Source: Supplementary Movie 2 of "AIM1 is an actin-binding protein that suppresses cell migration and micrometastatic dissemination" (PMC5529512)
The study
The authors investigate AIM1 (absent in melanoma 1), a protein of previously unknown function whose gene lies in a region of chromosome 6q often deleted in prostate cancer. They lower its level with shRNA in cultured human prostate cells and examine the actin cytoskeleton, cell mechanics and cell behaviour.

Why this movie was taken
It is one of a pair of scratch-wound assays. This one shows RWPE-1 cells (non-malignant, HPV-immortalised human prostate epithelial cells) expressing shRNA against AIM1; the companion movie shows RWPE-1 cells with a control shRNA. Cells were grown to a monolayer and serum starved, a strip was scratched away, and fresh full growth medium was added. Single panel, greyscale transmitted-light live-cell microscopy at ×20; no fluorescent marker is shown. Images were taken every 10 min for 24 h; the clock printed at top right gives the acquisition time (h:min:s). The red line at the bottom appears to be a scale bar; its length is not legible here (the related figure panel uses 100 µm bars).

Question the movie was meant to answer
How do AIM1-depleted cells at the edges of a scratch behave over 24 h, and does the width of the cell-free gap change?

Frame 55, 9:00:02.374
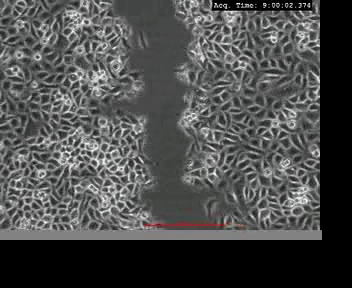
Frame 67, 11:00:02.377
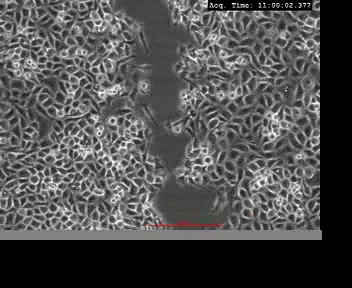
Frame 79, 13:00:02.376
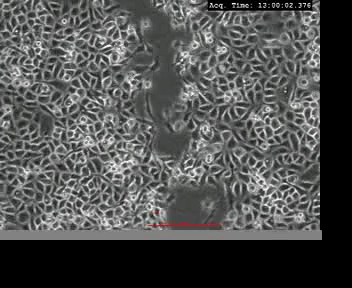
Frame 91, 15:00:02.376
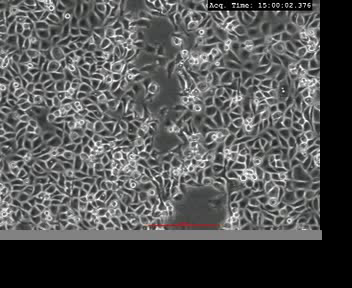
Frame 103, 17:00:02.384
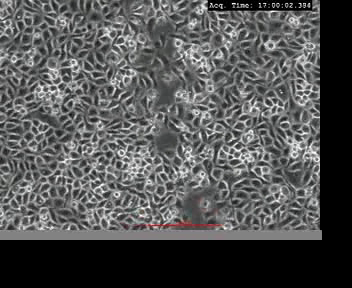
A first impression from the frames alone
One stretch of margin stalls for hours, becomes straight, then gives way and its pocket fills quickly. Seen: from about 9 h this margin hardly advances while the opposite one does. By 15 h it is straight and lined by cells stretched along it. Between about 15:30 and 17 h it gives way, cells enter from that side, and the pocket is mostly covered by 17:30-18:30. Known: in other epithelia, concave or taut edges can carry actomyosin cables that suppress lamellipodia. Inference: this edge switched from a tension-bearing, non-protrusive state to a crawling state. Later entry from the same side argues against a permanent lack of cells or a non-adhesive dish. A switch like this, in cells lacking an actin-binding protein, is not explained by faster migration alone.

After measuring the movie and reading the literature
One wound edge stalls while thin cells probe
One stretch of a scratch edge in AIM1-depleted prostate cells made little net progress for about ten hours while thin cells in front of it pushed out and pulled back, and then its remaining gap filled within about two hours; whether the edge itself broke cannot be told from this movie.

The missing tests come first. The claimed switch from a tense to a crawling edge needs actin or myosin imaging, recoil or traction, and none exists for this movie. One test I could run, tracking the straight border, went against my own first idea that it stayed whole and was bypassed. Its upper 14 rows stayed at x = 225-227 px in 9 of 9 images (14-18 h), which 3.7% of 980 overlapping in-sheet positions also did; the middle and lower parts did no better than chance. So the lower border may have broken, as the first reader said, or may be unresolved.

What is seen, in 1 of 1 stretch of the one sh-AIM1 movie, is a one-sided stall. The dense right sheet edge stayed at 220-229 px in 22 of 23 images between 5.5 and 16.5 h while the left edge moved about 4.3 px/h. The stall was not free of protrusion. Thin cells went out to 202 px by 9 h, back to 211 by 11 h, out to 199 by 13.5 h, back to 212 by 15.5 h and out again to 200 by 16.5 h; a spread cell is visible in front of the edge at 11-14 h. The later retraction overlaps with compression blocks and may be partly an artefact.

The border was straight in only 2 of 6 images tested, and several other bands were as straight. The last filling was quick: 762 px at 15.5 h, 240 at 16.5 h, 27 at 17.5 h. The file has one image per 30 min, not 10, so the timing of any break is unknown.

Slow right-side progress occurred in 5 of 7 other bands, though this stretch is the extreme. The one control movie has straight, stalled margins for many hours and late buds, but never closes. One movie per condition cannot link the stall to AIM1.

I favour ordinary uneven advance with repeated protrusion and retraction (about 60%); the switch gets about 15%, bypass about 10%. The source paper gives whole-wound closure, and Figs 3 and 5 and Supplementary Figs 2 and 3 show no local margin dynamics. The nearest paper opened, PMC4510701, already describes halted stretches and transient lamellipodia; PMC6110746 describes leaders emerging from quiet margins. Little is left as new: one unrepeated stall in this cell type.

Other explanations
(1) The first reader's switch from a tension-bearing, non-protrusive edge to a crawling one (about 15%; raised after). FOR: straight border at 14.5-15 h; lower border no longer trackable during filling; fast step at 16-16.5 h. AGAINST: repeated protrusion during the stall; straightness lasts 2 of 6 images and is matched elsewhere. The needed tests (actin/myosin reporter, laser recoil, traction) cannot be run here. (2) A static border bypassed from both ends (about 10%; my first reading, narrowed). FOR: upper 14 rows stationary in 9 of 9 images. AGAINST: middle and lower segments no steadier than in-sheet positions, and even the upper one is only 3.7%, uncorrected. (3) Sideways recruitment of cells toward the bridge above the pocket (about 7%): vertical motion about -3 px/30 min, but usable in only 5 of 9 steps at 9-13.5 h, 2 of 10 and 1 of 7 otherwise. (4) Compression loss or entry from below the image as the whole explanation (about 8%). (5) Scratch ridge or debris: nothing visible; not excluded. Drift: only loosely bounded, since the right-hand phase correlation looks pinned near 0.

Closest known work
Nearest: PMC4510701 (Ravasio 2015, passages opened): tissue stretches protruding into a gap halt until neighbours catch up; small transient lamellipodia come and go at cable-bearing edges; persistent lamellipodia at convex tips. Same: halted stretches, transient protrusion, uneven advance. Differs: designed MDCK-type gaps with actin/myosin staining, and concave edges advance faster there. PMC6110746 (Vishwakarma 2018, passages opened): a quiet margin precedes leader emergence, also in scratch wounds; induced leaders are transient and break the peripheral actin cable. Differs: MDCK/HaCaT, earlier times, force data. PMC12527913 (2025, passages opened): crawling at convex, purse-string-like at concave edges; no many-hour stall in the passages read. PMC5529512 (source, opened): whole-wound closure only. PMC6320856 (AIM1 biochemistry, search opening only). What is left as new: only that one stretch in an AIM1-depleted RWPE-1 scratch stalled for about ten hours.

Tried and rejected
My earlier claim that the whole border stayed in place and was bypassed: withdrawn after the ridge tracking and in-sheet comparison. The a check peak position at rows 184-196 (x 225-227) supported it, but rows 196-208 wandered from 227 to 234 between 14.5 and 17.5 h and were at 215 at 18 h. First coarse segmentation exaggerated sudden filling; replaced. Template-matching flow: too few usable steps. Control right-edge tracks caught debris in several bands and are not used; one left band mislocated. Control line fits used threshold 18 against 22, so only loosely comparable.

